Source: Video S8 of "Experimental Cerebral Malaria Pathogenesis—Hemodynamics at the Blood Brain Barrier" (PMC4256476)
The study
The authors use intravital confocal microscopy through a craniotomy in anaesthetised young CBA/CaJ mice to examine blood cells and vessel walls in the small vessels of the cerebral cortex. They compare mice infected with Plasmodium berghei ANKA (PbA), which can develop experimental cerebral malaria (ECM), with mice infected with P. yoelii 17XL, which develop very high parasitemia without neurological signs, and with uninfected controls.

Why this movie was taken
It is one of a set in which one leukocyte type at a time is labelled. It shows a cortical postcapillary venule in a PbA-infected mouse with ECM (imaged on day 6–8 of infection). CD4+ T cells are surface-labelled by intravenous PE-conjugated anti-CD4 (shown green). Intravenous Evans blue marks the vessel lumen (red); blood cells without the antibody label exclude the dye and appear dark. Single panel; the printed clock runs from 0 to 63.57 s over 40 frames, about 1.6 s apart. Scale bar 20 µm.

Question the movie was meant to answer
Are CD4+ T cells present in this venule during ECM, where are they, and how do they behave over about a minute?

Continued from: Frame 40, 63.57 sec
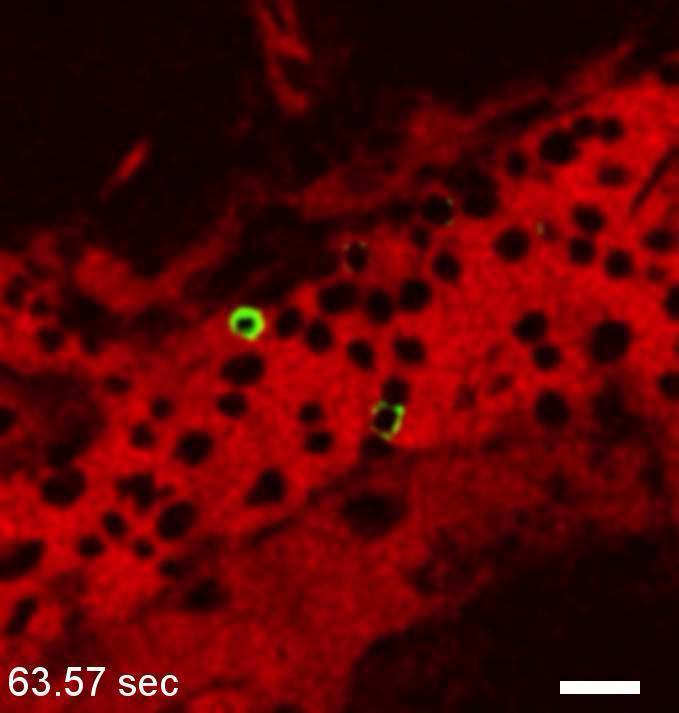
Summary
This cortical postcapillary venule acts as a trap for leukocytes during ECM. Inflamed endothelium probably holds them through integrins while plasma and red cells pass through the remaining lumen. Dozens of leukocytes fill the vessel at 0 s and most are still there at 63.57 s. Three clear CD4+ cells, two of them at opposite margins, stay in place throughout, with net shifts of about 1 µm at most, within the range of outline change and tissue movement. The probable fourth shifts about 3 µm, some 2 µm of it in the first 1.6 s, but unlabelled neighbours shift similarly, so the tissue probably carried it. A probable fifth appears intermittently in mid-vessel from 35.86 s. Dark streaks, probably red cells, rearrange between frames, so the cells are arrested against flow. Two kinds of tissue movement overlie this. Brief jumps (4.89, 8.15, 16.30, 24.45, 35.86, 42.38, 45.64, 52.16 and 58.68 s) each displace only part of one scan and reverse, some also affecting vessels outside. A slower one-way change, probably drift in depth, brings attached leukocytes into view at both ends, lets others fade, and leaves the crowded end almost free of streaks from about 44 s. No labelled cell visibly detaches or crosses the wall.

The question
The movie answers the question clearly for the three well-labelled cells and partly for the whole population. CD4+ T cells are present but a small minority: three clear and two probable among dozens of unlabelled leukocytes. Two clear ones sit at opposite margins (0.00-63.57 s), and the label was given intravenously, so they are most likely luminal. They behave as arrested cells: rolling is excluded, and so is sustained crawling at the roughly 5-9 µm/min that CD8+ T cells show in a companion ECM movie, as comparing 0.00, 24.45, 45.64 and 63.57 s shows. Crawling at about 1 µm/min or less and later crossing remain open. The fourth and fifth cells rest on intermittent specks and arcs (27.71, 45.64, 63.57 s), although over the whole movie the specks of each add up to a ring around its body. One optical section probably undercounts CD4+ cells.

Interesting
1. The weaker marginal cell carries about 60% of its anti-CD4 on the side facing open plasma, away from the unlabelled cells it touches, in every part of the movie (24.45, 45.64 s), while the strongest cell keeps a fuller ring. CD4 may be polarised or clustered by antibody, or the cell may be tilted or shielded by its neighbours. Confidence that the asymmetry is real is moderate, in its cause low. Rapid z-stacks with a membrane dye and Fab fragments, plus TCR staining to confirm T cells, would test this.

2. Dimmer Evans blue persists beyond a dark line along the venule throughout, and no dark streaks of passing cells appear in it. The uninfected companion movie lacks such a band and the CD8+ ECM movie has one, so it is probably plasma protein leaking into the perivascular space, as reported for these venules in ECM (PMC3486917). A slow or out-of-focus vessel is less likely. Confidence is moderate. Timed tracer injection with an endothelial marker would separate the two, and deeper stacks could show whether leak lies near arrested cells.

3. Dark rods recur in the plasma beside the weaker cell to the end (24.45, 63.57 s), while streaks nearly vanish from the crowded end. Adherent leukocytes may channel red cells into narrow or slow streams, hindering drainage, or some red cells may be briefly tethered, but drift of the section toward the wall could also remove streaks at one end. Confidence is low to moderate. Fast line scans of labelled infected and uninfected red cells at several depths would test this.

